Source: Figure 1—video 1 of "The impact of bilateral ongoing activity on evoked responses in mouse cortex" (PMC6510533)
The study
The authors image the dorsal cortex of both hemispheres in head-fixed transgenic mice doing a visual task (turning a wheel to report a grating's side), to study ongoing activity and responses to stimuli.

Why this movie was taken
It shows example trials (the legend mentions three) from the period before the visual stimulus, when the mouse must hold the wheel still for at least 500 ms. Left: map of both hemispheres, separated by a gap at the midline; colour is fluorescence, blue -10% to red +10%. Right: face and eye camera views, above traces of wheel velocity and licks. Probably calcium signals from GCaMP6 in cortical neurons, imaged at 35 Hz per channel; the exact mouse line is not stated. The frames say "Figure 1G", a panel absent from the published figure (probably now 1E). The meanings of the dashed line and grey band, and the length of the black bar, are not given. Image size and playback speed are also not given; titles and fades separate trials.

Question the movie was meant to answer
How is cortical activity distributed over the two hemispheres before a stimulus, and do visible movements accompany it?

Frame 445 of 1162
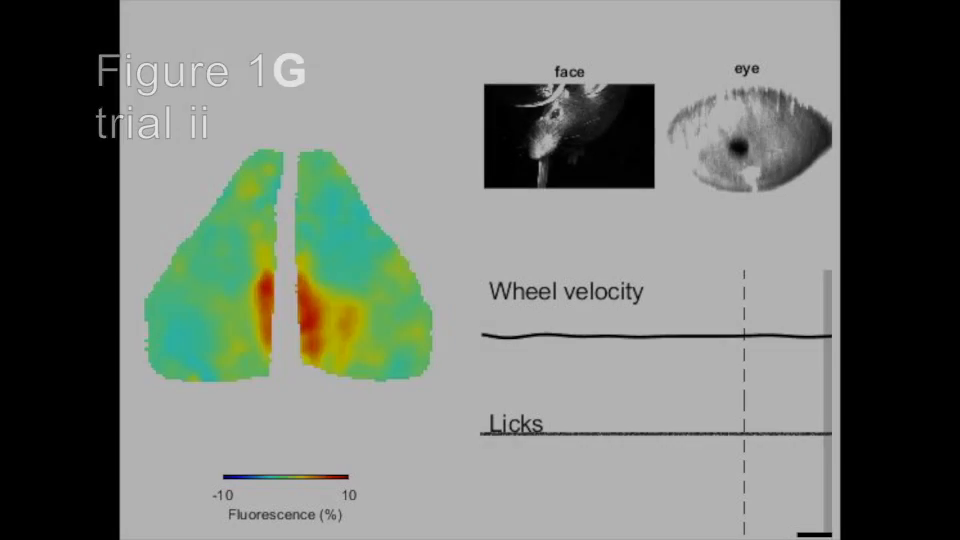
The dorsal cortex is a sheet of linked areas in two hemispheres: frontal and motor cortex at the narrow front, somatosensory cortex along the sides, visual cortex at the back and retrosplenial cortex beside the posterior midline. When neurons fire, calcium enters them and an indicator, probably GCaMP6, brightens, so each pixel reports the pooled activity of many cell bodies and processes. Each map is held for nearly eight file frames; if it is one 35 Hz image, a step is about 29 ms, the black bar is close to 0.1 s, and this movie is strongly slowed. Blood volume lags cortical firing by about a second in awake mice (PMC7758068), so it should matter little for changes within tens of milliseconds. Callosal fibres and shared thalamic and neuromodulatory input normally couple the hemispheres, so spontaneous activity is often bilateral. The experiment asks what this network does while the mouse holds the wheel still before a grating appears, and whether movement explains it.

In this trial the cortex is active, but locally. Strips flanking the posterior midline, most likely retrosplenial cortex, reach about +7% in both hemispheres, while most frontal and lateral cortex sits near or slightly below baseline. The pattern is only partly symmetrical: in one hemisphere activity is broader and a weaker patch extends laterally, perhaps into medial visual or parietal areas. The wheel trace is nearly flat and the lick trace shows no licks, so neither overt action readily explains this activity. The small pupil fits low arousal, though ambient light also sets its size, and one frame cannot exclude whisking.

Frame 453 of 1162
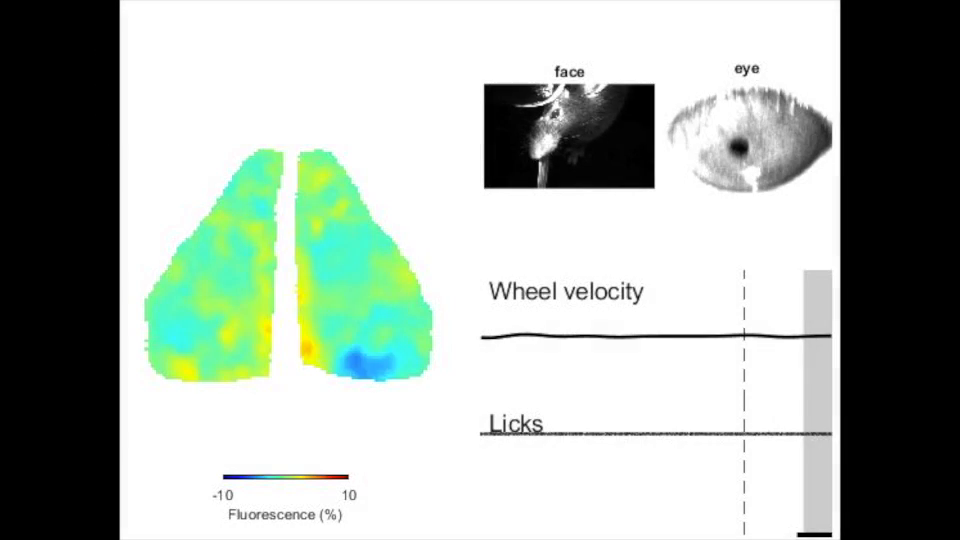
The retrosplenial bout is ending in both hemispheres. The weaker lateral patch fades first, while the strips beside the midline stay high and then drop to only a few percent above baseline within about two map steps, roughly 60 ms, leaving a small warmer focus at the back of the strip in the hemisphere that was more broadly active. Probably these neurons have reduced their firing together. The near-simultaneous fall suggests callosal coupling or shared input.

As that activity fades, the posterior, probably visual, cortex of the same hemisphere sinks to roughly -5%, a dip already faintly present before the midline strips collapse. Its counterpart across the midline stays near or slightly above baseline, so not all of this activity is bilateral. Local inhibition or weaker thalamic drive could lower firing there; the dip forms too quickly for a change in blood volume to be a likely cause.

The wheel stays nearly still, no licks appear and the pupil stays small, so none of these readily explains the shift.

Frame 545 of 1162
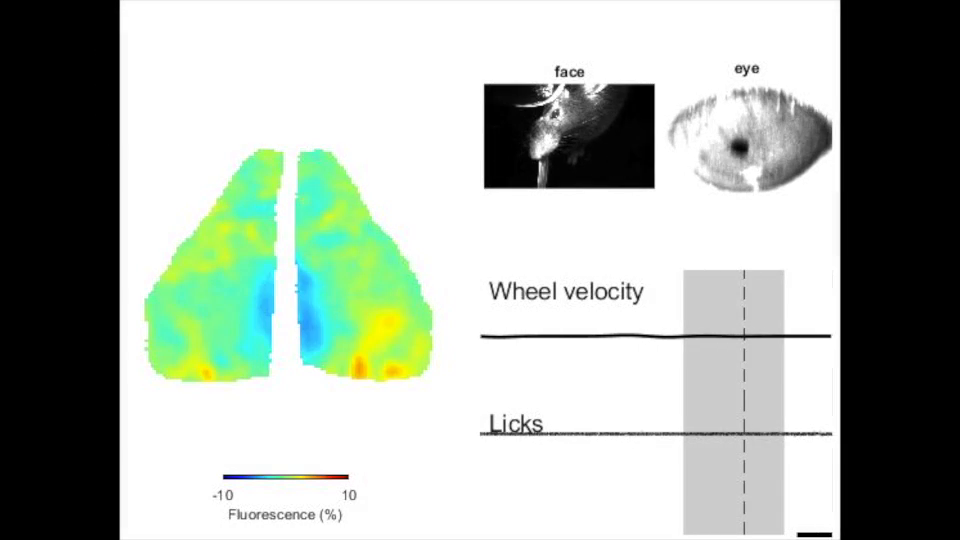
Spontaneous activity has moved from the midline to the back of the cortex. Posterior, probably visual, cortex warms in both hemispheres, but out of balance: the hemisphere that had not dipped leads, reaching about +7%. The two then come close to level, before the formerly dipped side peaks more broadly at about +9%, roughly 0.1 s after its partner. By now only small foci remain near the posterior edge. Shared thalamic drive or callosal coupling could engage both sides, while local excitability probably sets the timing and strength of each.

Around the second peak, the retrosplenial strips begin to sink, and within about 0.1 s reach about -4% in both hemispheres. Neurons here have probably lost a shared drive or come under inhibition; the drop is too fast for blood volume to be its main source.

The wheel is nearly still, licks are absent and the pupil stays small, so overt movement or a large arousal shift is an unlikely cause. The whiskers barely change during the first visual peak and shift slightly around the second, so subtle whisking could contribute there. If the dashed line is the present and the band the pre-stimulus window, visual cortex was already active before that window opened.

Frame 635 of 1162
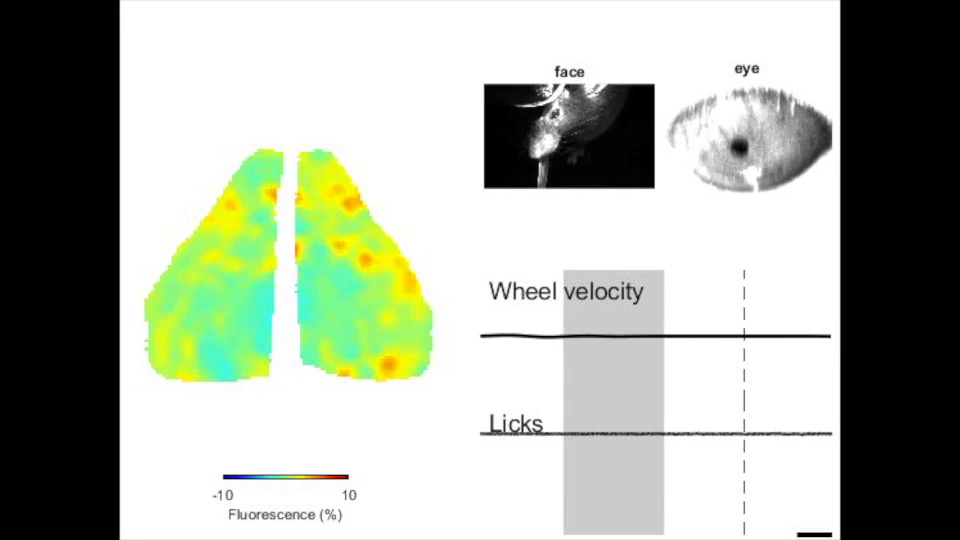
The retrosplenial cortex rebounds from its trough into a second, stronger bilateral bout. Both midline strips recover to baseline, while posterior cortex in one hemisphere, already quieter after its visual peak, dips to about -4%. The strips then climb to about +8 to +9%, more broadly on that side, whose dip reverses into warming. This peak comes about half a second after the last one. Foci in frontal and motor cortex rise too. As the retrosplenial strips fade, activity persists and peaks farther forward along the midline about 60 ms later, probably in medial secondary motor and cingulate cortex. Retrosplenial cortex has reciprocal connections with secondary motor cortex (PMC12014379), so activity may spread between them, though staggered thalamic input could produce the same order.

As this ends, posterior cortex in the broader-bout hemisphere dips to about -4% again, then largely recovers; its counterpart follows neither dip. The same patch therefore goes quiet before and after the bout, which looks more like a local fluctuation than a lasting suppression. Only scattered foci, mainly frontal and lateral, now remain.

Wheel and licks stay flat and the pupil small. If the dashed line is the present, the bout peaks just after the band passes, but its midline, bilateral pattern does not resemble a simple visual response.

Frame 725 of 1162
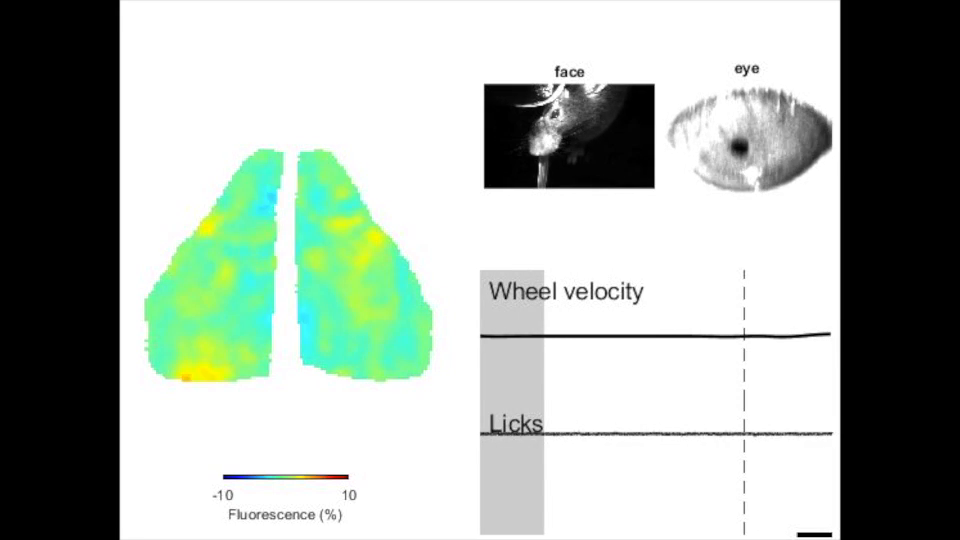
The retrosplenial network fires a third bout, again stronger in the hemisphere that led the second. Both strips dip a few percent below baseline while medial frontal foci persist; then activity gathers in the strips and peaks at about +8% in the leading hemisphere and +6% in the other, about 0.34 s after the second bout. Such spacing, near three per second, suggests a loose slow rhythm; in other mice, 3-6 Hz power in the quiet period before a stimulus is greater when the pupil is small (PMC7758730). This time frontal midline activity precedes the peak, so the earlier back-to-front order is not a fixed route; shared drive with variable timing is at least as likely.

As the strips fade, posterior, probably visual, cortex becomes lopsided. The other hemisphere's sinks to roughly -4 to -5%, while the leading one's warms and peaks near +9% at its back edge, alongside frontal midline foci. The side that dips is now reversed, which argues against a fixed local defect and for fluctuating local excitability or thalamic drive. Both hemispheres then settle near or slightly below baseline.

Licks and pupil do not change. The wheel trace bends slightly at its leading edge; if the dashed line is the present, that movement is still to come. A response to a one-sided grating cannot be excluded.

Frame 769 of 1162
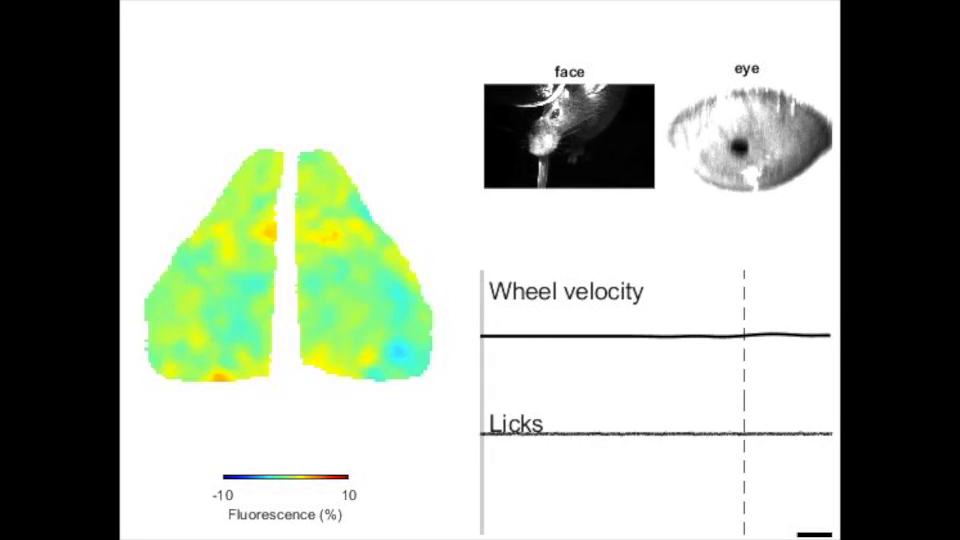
Activity builds in posterior and frontal networks, and the retrosplenial cortex joins only modestly. The strips first dip slightly, while the posterior, probably visual, cortex of the hemisphere that led the last bout rekindles and holds a focus of about +7% at its back edge, with little matching rise across the midline. An anterolateral focus, perhaps in motor or mouth somatosensory cortex, then grows in the same hemisphere. Frontal and medial motor areas join on both sides as much of the cortex warms, and the retrosplenial strips rise with them to about +5%, roughly 0.3 s after the third bout. This suggests a shared drive on top of local activity, and perhaps a weak fourth beat of the retrosplenial sequence. The broad rise collapses within one map step, about 29 ms, leaving small medial frontal foci on both sides and a shallow posterolateral dip in the other hemisphere. That is too fast for blood volume, though a flicker in illumination could add to so broad a change.

If the dashed line is the present, a slight wheel deflection reaches it only as the broad activity fades. Frontal activity therefore precedes it and could be preparatory, but one tiny deflection cannot establish a link. Licks remain absent and the pupil small. The posterior focus could be spontaneous or visually driven.

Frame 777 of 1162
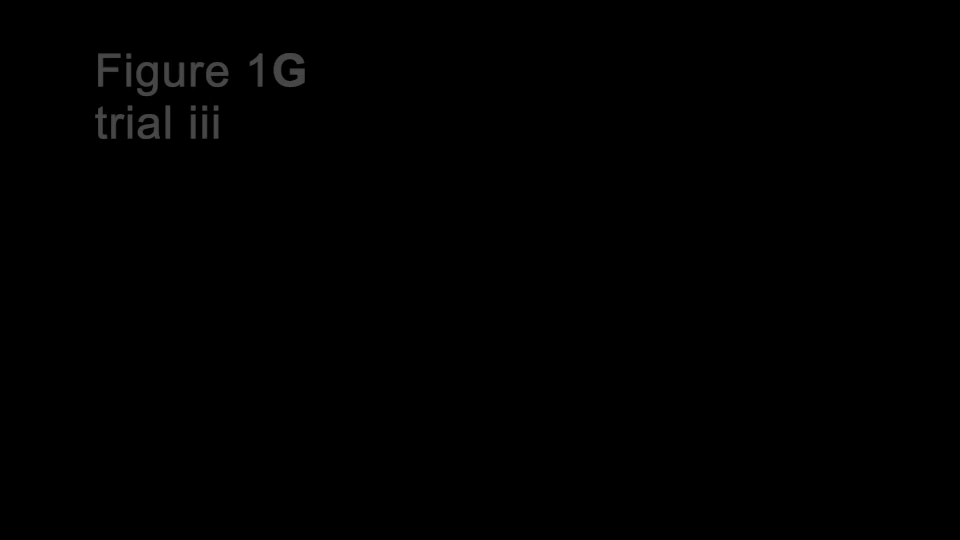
The cortex is not visible here: the movie has cut to the title for trial iii, so the blank says nothing about whether the neurons went quiet. The last trial ended with only small medial frontal foci and one at the posterior edge, and how those resolved is not shown.

That trial leaves a clear picture to test. The retrosplenial network fired repeated bouts in both hemispheres, while posterior, probably visual, cortex rose and dipped unevenly, with the weaker side changing. All this happened with the wheel almost still, no licks and a small pupil, which points to internally generated activity, although whisking and other small movements were not measured.

The time between trials is unknown, so the next activity should not be read as a continuation. If retrosplenial bouts and lopsided visual activity recur, they are probably general features of this mouse's waiting state; a different pattern would suggest that the state varies from trial to trial.

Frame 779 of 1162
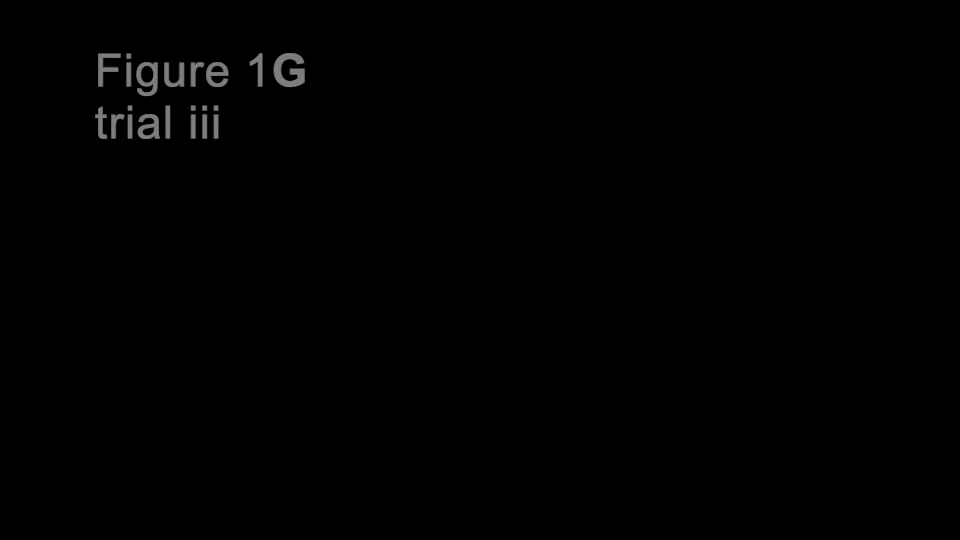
The cortex is still out of view behind the trial iii title, so these frames carry no information about neuronal activity, wheel, licks or pupil, and no change in the mouse's state can be inferred.

The coming trial can help separate two explanations left open by the last one. If retrosplenial, frontal and visual areas again fluctuate while the wheel stays still and licks are absent, internally generated drive through thalamic, callosal and neuromodulatory pathways becomes more likely. If the activity instead rises together across many areas with a wider pupil or visible face movement, arousal or movement would be the better explanation; in other mouse recordings, whisking and other uninstructed movements are accompanied by broad cortical activation. Neither outcome has been shown yet.

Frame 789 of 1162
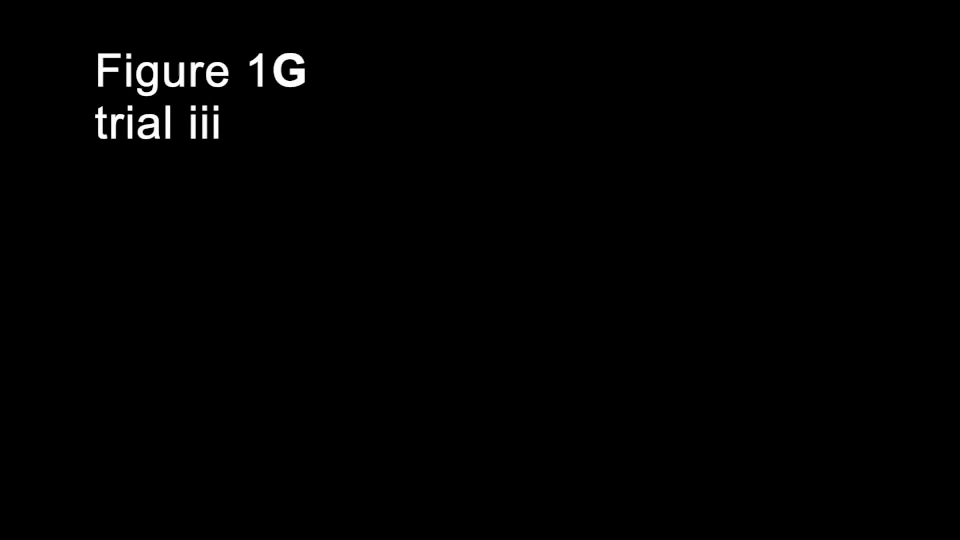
The cortex and the mouse remain out of view behind the trial iii title, so this interval adds nothing about neuronal activity, wheel, licks or pupil, and neither explanation for the earlier bouts gains or loses support.

One limit on the coming comparison is worth setting now. The map shows change relative to a baseline whose calculation is not given, so a region at 0% is not silent; its neurons may be firing at their usual rate, and a dip means less fluorescence than that reference. When the cortex returns, the timing and balance of activity between areas and hemispheres will therefore be safer to compare with the last trial than absolute levels. A single further trial can show whether the retrosplenial bouts recur, but not how often they do.

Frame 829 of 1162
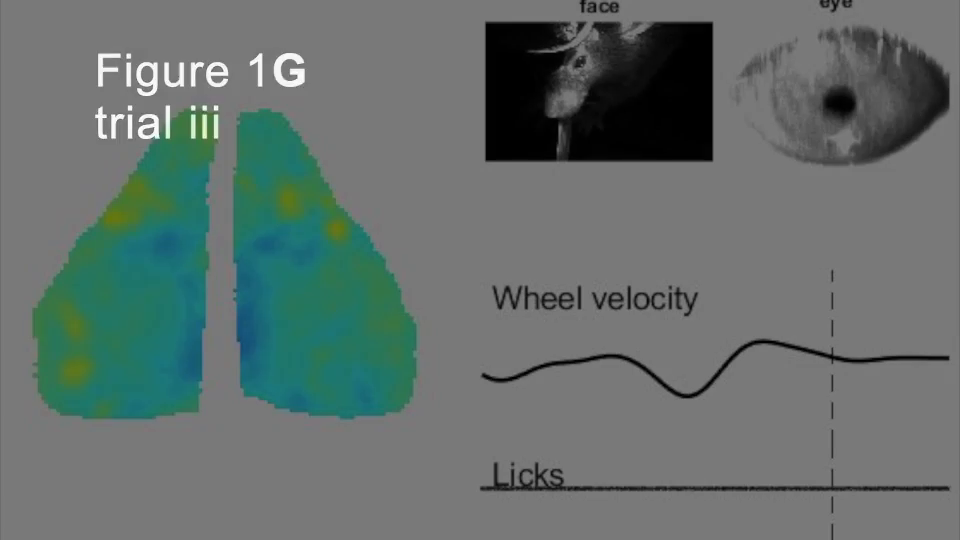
The cortex returns in a different state from the last trial's bouts. Retrosplenial cortex is now below baseline along both sides of the midline, more deeply in one hemisphere, and a second low patch lies farther forward on both sides, probably at the medial motor-somatosensory border. Small warm foci sit in anterolateral, perhaps motor or mouth somatosensory, cortex on both sides, while posterolateral foci appear in only one hemisphere. Shared drive to the midline areas has probably dropped while lateral activity stays local; the fade-in mutes the map, so the size of these changes is uncertain.

The mouse also seems to have moved recently. If the dashed line is the present, the wheel velocity swung one way and then the other just before it, and is now settling. Low midline activity could therefore follow that movement, or be a spontaneous trough like the one seen last trial. Licks are absent and the pupil is small, giving no sign of high arousal.

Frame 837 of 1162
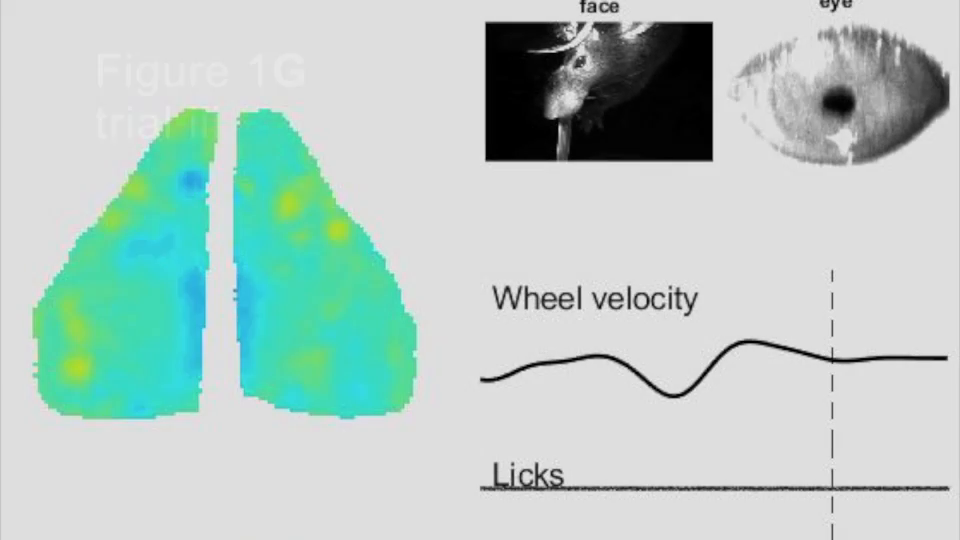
The midline cortex is probably beginning to recover from its trough. The retrosplenial strips are still below baseline, but the deeper side has risen and the two hemispheres are now nearly matched. The low patch at the probable medial motor-somatosensory border has largely cleared in that same hemisphere and only weakened in the other. The fade-in exaggerates the general brightening, but it cannot explain this uneven change or the small new dip in medial frontal cortex of the other hemisphere.

The lateral foci change independently: one hemisphere's anterolateral pair weakens, while its posterolateral foci and the opposite anterolateral pair persist. Local circuits therefore probably sustain them, rather than one drive common to the whole cortex.

If the dashed line is the present, the wheel is now almost settled, so the recovery could reflect the end of movement or a spontaneous rebound. Licks remain absent and the pupil small. The traces have barely advanced, so this is only a brief step.

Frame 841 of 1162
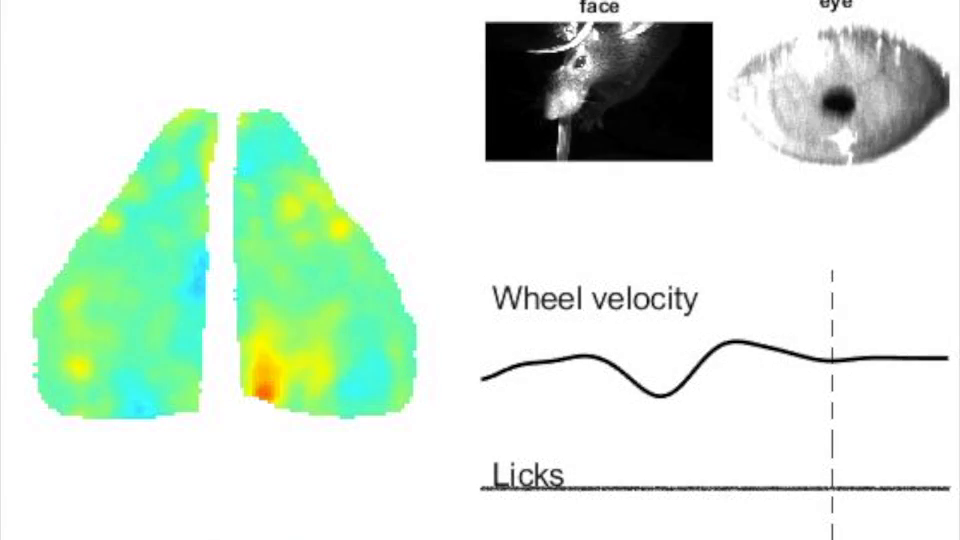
The posteromedial cortex of one hemisphere has become active as its retrosplenial strip leaves the trough. A focus of about +6% sits at the back beside the midline, with weaker activity reaching laterally, probably into medial visual areas. It appears in a single step of the map, and the map has kept its usual pace through the fade, so the rise probably took only about 29 ms; such a sharp onset fits many neurons being recruited together.

The recovery is no longer balanced: part of the other retrosplenial strip remains a few percent below baseline, and its posterior edge dips slightly. Local excitability or uneven thalamic input probably lets one side escape first. Farther forward, the medial frontal dip in that lagging hemisphere gives way to mild warming along the midline, while the lateral foci in both hemispheres persist.

If the dashed line is the present, the rise comes as the wheel settles, so a rebound after movement remains possible. Licks are absent and the pupil is small, but the whiskers look slightly changed, so a small whisk cannot be excluded.

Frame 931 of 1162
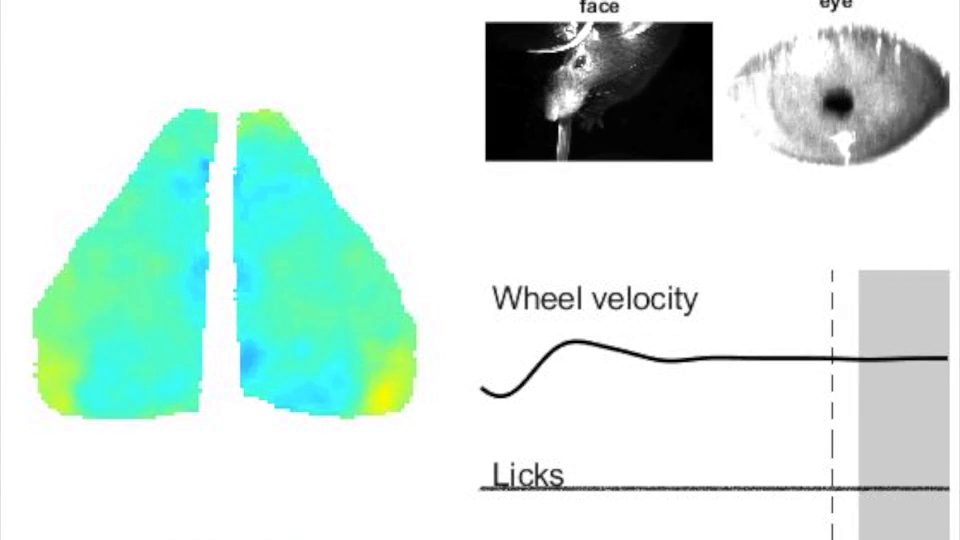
The retrosplenial bout seen three times last trial recurs, so it is probably a common feature of this mouse's waiting state. The hemisphere that rose first reaches about +10% with weaker warming along its midline, and the other soon joins with a tighter focus, peaking roughly 50 ms later. The first then fades while the second stays strong and holds a lone focus before it too collapses. This staggered handover fits a shared drive or callosal coupling, with local excitability setting each side's onset and duration.

As the bout ends, medial frontal cortex dips on both sides, briefly recovers, then sinks again. The midline strips now sit a few percent below baseline, while both posterolateral margins warm faintly, to about +2 to +3%, perhaps in lateral visual or auditory cortex. Activity has probably shifted between networks.

If the dashed line is the present, the bout peaks after the wheel has almost settled and ends before the band arrives. Ongoing wheel movement is therefore unlikely to sustain it, although a post-movement rebound remains possible. The whiskers keep shifting slightly through the bout and quieten only toward the end, so whisking could accompany it. Licks stay absent, and the pupil narrows by about a tenth in area, so arousal is not visibly rising.

